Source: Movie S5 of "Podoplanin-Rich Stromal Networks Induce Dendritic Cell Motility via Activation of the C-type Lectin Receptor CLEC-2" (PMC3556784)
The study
The authors study mouse dendritic cells (DCs), which carry antigen from tissues to lymph nodes, and fibroblastic reticular cells (FRCs), stromal cells of the lymph node that display the surface glycoprotein podoplanin. They test whether podoplanin and its receptor on DCs, CLEC-2, play a part in DC shape and movement.

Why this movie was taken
It is the wild-type condition of a 3D co-culture model; other movies use DCs lacking CLEC-2 or FRCs lacking podoplanin. Wild-type DCs (the methods describe bone-marrow-derived DCs) were seeded at 5:1 with wild-type primary lymph node FRCs in a collagen/Matrigel gel. In this gel FRCs form a branched, elongated network. Single panel, transmitted light, no fluorescent marker; the printed label reads "WT DCs". Frames are 2 min apart, 33 frames, so about 1 h. Scale bar 50 µm. No clock is printed.

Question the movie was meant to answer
What do wild-type DCs do over about an hour in a 3D gel containing wild-type FRCs, in shape, position and contact with the FRCs?

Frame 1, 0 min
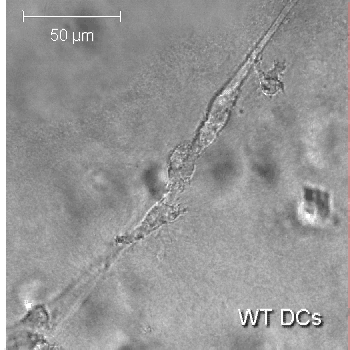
Fibroblastic reticular cells (FRCs) build the scaffold of the lymph node, and dendritic cells (DCs) arriving with antigen crawl along it to meet T cells. A DC moves by pushing out actin-driven protrusions and pulling its body along by actomyosin contraction. FRCs carry podoplanin, and its receptor CLEC-2 on DCs is known from platelets to signal through Syk, so FRC contact could act on the DC cytoskeleton. This wild-type gel has both partners and sets the baseline for shape, movement and contact.

At the start, one stretched cell or a few in line, most likely FRCs, form a strand over 150 µm long, with a thin process leading into a thicker body. Several granular cells, probably DCs by size and texture since nothing is labelled, are already on it. One is fairly rounded, about 20 µm long; just beyond it another lies drawn out along the strand for nearly 40 µm, with a ruffled, branched end projecting into the gel. A smaller cell sits beside the thin process, bearing short protrusions, one of which seems to reach the FRC. Contact therefore predates filming, and the DCs are not uniformly round. Whether they crawl, spread or merely hold on cannot be judged from one frame.

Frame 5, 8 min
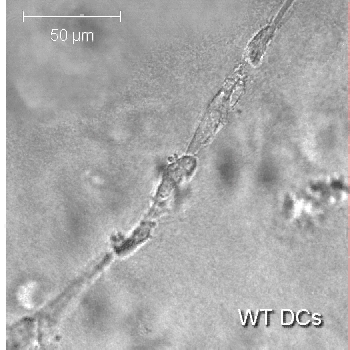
The DCs are crawling, and the FRC strand serves as their track. The small cell beside the thin process pulls itself aboard. Its arm, already touching the FRC as the first note suspected, thickens and stays attached, and between 4 and 8 min the body follows, leaving a curled tail that is then drawn in. The body moves about 20 µm and ends smooth and compact, lying along the strand. This is probably actin-driven extension, adhesion at the tip, then actomyosin contraction of the rear.

The drawn-out DC farther along does something similar in the opposite direction. Its tip on the strand forks but hardly advances, while a thin branched process in the gel withdraws and the body closes up behind the tip, shortening to about 25 µm. Opposite directions argue against drift or one shared guidance cue. Near the middle, overlapping bodies cannot be followed individually.

FRC contact evidently permits rapid shape change, but CLEC-2's role cannot be judged from this condition alone.

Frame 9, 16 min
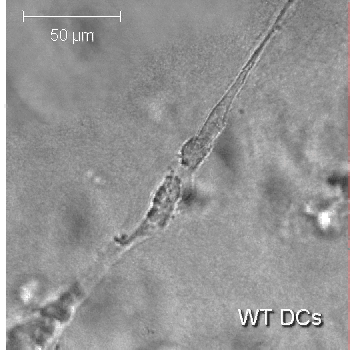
The DCs now travel whole cell lengths along the FRC, which stays in place as a scaffold while they pass over it. The DC on the thin process moves about 20 µm between 8 and 12 min, then leaves the field. The next one goes the opposite way, slowly at first, then about 20 µm from 12 to 14 min, and meets the granular cells midway. Toward the other end, a compact DC stretches and becomes lumpy, then travels roughly 50 µm to the granular mass there. It leaves a dark, granular knob about 6 µm across where one prong of its forked tip had been, either a shed remnant or FRC material it had covered. Bursts and shape changes fit cycles of actin protrusion and actomyosin contraction, probably with adhesion turning over quickly enough to release the rear.

Departing DCs uncover smooth, slender FRC processes, so part of the strand's earlier thickness was DCs. The midway cells round up, overlap and regroup without clear individual tracks. By 10 min a blurred cell, probably a DC above or below the focal plane, has crossed to the other side of the strand near them, so DCs may pass around the FRC as well as along it.

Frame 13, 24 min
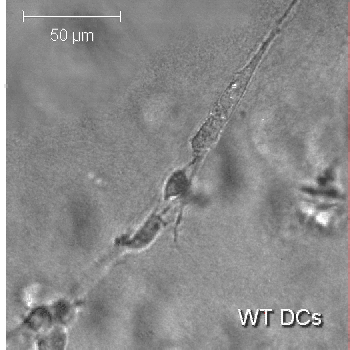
The tangled midway DCs sort themselves into separate cells that now alternate between compact and stretched shapes while staying on the FRC strand. By 18 to 20 min the granular body has resolved into a compact cell and a drawn-out one. The drawn-out cell reaches toward the dark knob left on the strand, and its body moves up about 15 µm between 16 and 24 min, leaving a thin, branched rear. The knob keeps its place throughout, and a gap separates it from the cell at 22 min, so it is not the cell's anchored tip. Extension at the front followed by contraction behind probably drives the advance.

The DC above stays rounded through 22 min. By 24 min that round profile has gone and a granular, elongated body occupies the FRC there, so the DC has probably spread along it, though FRC granules coming into focus could contribute. A thin process beside the compact cell lengthens into the gel by 22 min, then shortens; its owner, DC or FRC, is unclear.

At the strand's far end, the granular mass resolves into several rounded DCs. Travel is shorter than before, so active shape change need not produce net migration.

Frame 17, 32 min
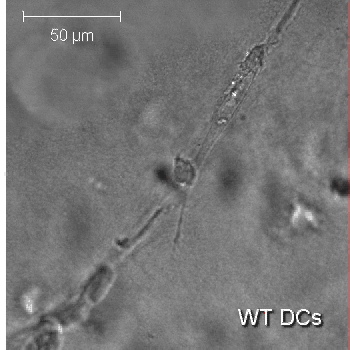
Two DCs crawl away from the middle in opposite directions along the same FRC strand, so the strand offers a route without imposing a direction. One granular DC glides about 40 µm along the FRC, drawing in its rear before gathering into a compact, ruffled body by 32 min. It uncovers a smooth FRC with bright granules that stay put, so the earlier granular look was probably a DC lying over FRC granules. The drawn-out DC below travels about 35 µm toward the far cluster, mostly before 30 min, and shortens into an oval.

It slides past the dark knob without carrying it off, so the knob is attached to the FRC or is part of it.

Between them, the compact DC changes from teardrop to round to ruffled but shifts under 10 µm, probably protruding without lasting polarity. A blurred neighbour, probably the same out-of-focus DC that changed sides around 8 min, crosses back over the strand between 30 and 32 min. FRC contact therefore accompanies both travel and near-stationary reshaping.

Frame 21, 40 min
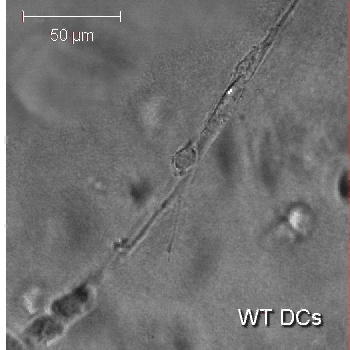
The DCs now mostly reshape in place on the FRC instead of travelling, as if pausing between bouts of crawling. The oval DC advances another 8 µm or so by 34 min, then stops. A granular DC from the far cluster crawls to meet it and overlaps it by 38 to 40 min, while a tapered process from the pair, probably an actin-driven protrusion, reaches back along the strand.

The compact DC shuttles back and forth, ending only about 6 µm away, so it probably protrudes at alternating ends without stable polarity. The upper DC draws out and flattens along the FRC with little net movement.

The blurred neighbour, probably a DC, stays beside the compact one until 36 min, then moves about 17 µm parallel to the strand, keeping roughly 10 µm to its side. It therefore follows the strand's direction although contact cannot be seen. The thin process bends and straightens but keeps its base as the compact DC shifts, favouring an FRC branch. The knob also stays put.

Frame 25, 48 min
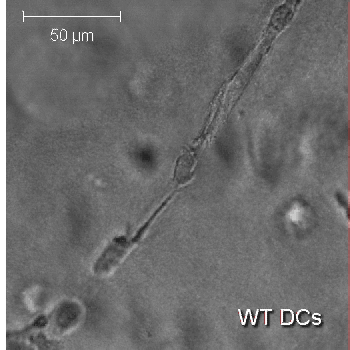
The DCs resume crawling on the FRC after the pause, with a protrusion leading the body in at least one. The overlapped pair separates: one DC follows the line of the tapered process seen at 40 min, stretches out by 42 min, and is beside the knob by 44 min, nearly 30 µm along. It then stays there as a stubby cylinder, while its partner remains behind and rounds up. This fits a stabilised actin protrusion setting direction before rear contraction.

The upper DC broadens through 46 min. At 48 min smooth FRC lies where it was, and a granular, fringed body sits some 30 µm on, close to the compact DC. If this is the same cell, it made one of the fastest runs so far; with no frame in between, a different cell cannot be excluded. Another DC enters along the strand's upper end. The compact DC still alternates between round and stretched nearly in place.

The blurred neighbour turns back along the strand and edges out to about 20 µm from it, without visible contact. The thin process fades by 44 min, so a stable FRC branch is less certain; it retracted or left focus.

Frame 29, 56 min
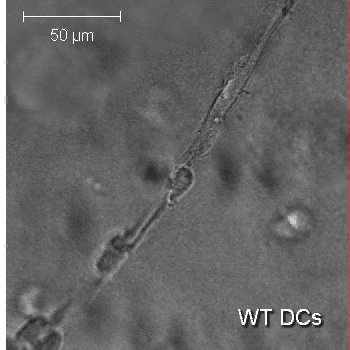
The DCs keep using the FRC strand as a shared track, and the fastest traveller slows where the strand widens into the FRC's granule-bearing body. The cell that entered from the strand's upper end glides about 30 µm by 52 min, then nearly stops on the stretch where another DC lingered from 32 to 46 min. The next DC is then still some 15 to 20 µm ahead, beyond bright granules that hold their place and so belong to a stationary FRC. Local FRC shape or adhesion could cause the stop; crowding is possible but contact between the two DCs is not clear. The granular DC ahead draws its lower end back by 54 min, leaving a thin tail, then spreads down again until it abuts the compact DC by 56 min. A cycle of protrusion and contraction probably underlies this.

The compact DC alternates between round and pear-shaped, shifting only about 6 µm each way. Past the nearly stationary DC at the knob, a far-cluster DC withdraws about 15 µm, and a thin process, probably FRC, comes into view where it sat. By 56 min the blurred gel cell moves closer to the strand, but contact is unclear.

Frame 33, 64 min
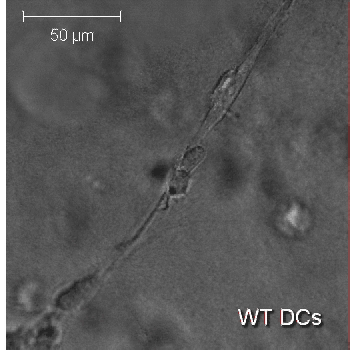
The DCs are still crawling and reshaping on the FRC strand as the hour ends, and contact with it neither traps them nor keeps them moving. The DC parked at the knob for over ten minutes sets off again: its irregular end smooths by 58 min, it covers about 17 µm by 60 min and another 10 µm by 62 min, then stops near the far cluster as a tapered spindle. A burst after a pause suggests renewed polarity with rear contraction. The dark knob is no longer distinct at 58 min, and only a faint granular patch is left on the FRC once the cell has gone. Two earlier DCs passed without removing it; this one may have taken up, carried off or flattened most of it.

The upper DC draws in its upper end until it can hardly be told from the FRC's granular body. The granular DC below parts from it and shortens into an oval against the compact DC. The compact DC extends a side protrusion at 58 min, withdraws it by 60 min, then turns angular with little travel.

Wild-type DCs thus alternate between reshaping and two-way travel on FRCs; CLEC-2's contribution needs the knockout comparisons.

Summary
FRCs form a long strand in the gel, and DCs use it as a shared track. A DC probably crawls by pushing out actin-rich protrusions, gripping the FRC and contracting its rear, while the FRC stays largely in place. DCs are already on the strand at 0 min. A small one hauls itself aboard by 8 min, and by 16 min several have travelled about 20–50 µm in opposite directions. The tangled middle DCs separate between 16 and 24 min, and two leave in opposite directions by 32 min, exposing smooth FRC. From 32 to 40 min most reshape with little travel. Crawling resumes by 44 min, another DC enters by 48 min, and it stops on the FRC's granule-bearing body by 52 min. One DC pauses beside a dark knob from about 44 to 56 min, then moves on, and the knob is largely gone. Throughout the later half, a compact DC keeps changing shape within about one cell length.

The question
Wild-type DCs repeatedly round up, stretch and ruffle, and many crawl along the FRC in both directions, with clear bursts of about 20 µm in 2 min and one possible run of about 30 µm. Contact is frequent and prolonged, but its type varies: DCs board, travel, pause or reshape locally. Frames at 0–16, 24–32, 40–48 and 56–64 min show this best. The movie answers the descriptive question clearly for this strand, but only partly overall: one field has few followable DCs, unlabelled cells overlap, and gel cells are out of focus. It cannot show whether FRC contact causes the shape changes, or whether podoplanin and CLEC-2 are needed; that requires the other conditions.

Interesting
1. DCs pause and restart while remaining on the FRC, most clearly beside the knob. Polarity may collapse and re-form without detachment. I am confident of the pause, not the mechanism. Imaging F-actin and myosin reporters, with Rac or myosin inhibition, would test it.

2. A compact DC stays within about 20 µm, roughly one cell length, for 40 min while reshaping, as others travel. It may have unstable polarity, stronger local adhesion or a different maturation state, or neighbours may block it. The behaviour is fairly clear; the cause is open. Labelled DCs at low density, with maturation and adhesion markers, could separate these.

3. A dark knob stands on the FRC after one DC leaves by 12 min and survives the passage of another. A third DC rests against it from 44 to 56 min, and from 58 min only a faint patch can be made out. It could be an FRC structure, or membrane shed by the first DC and taken up by the last; neutrophils can take up migrasomes, membrane bodies shed by other migrating neutrophils (PMC9786993). I am unsure of its origin, and it may have been flattened instead. Differently coloured membrane labels on DCs and FRCs would show who made it and where it went.

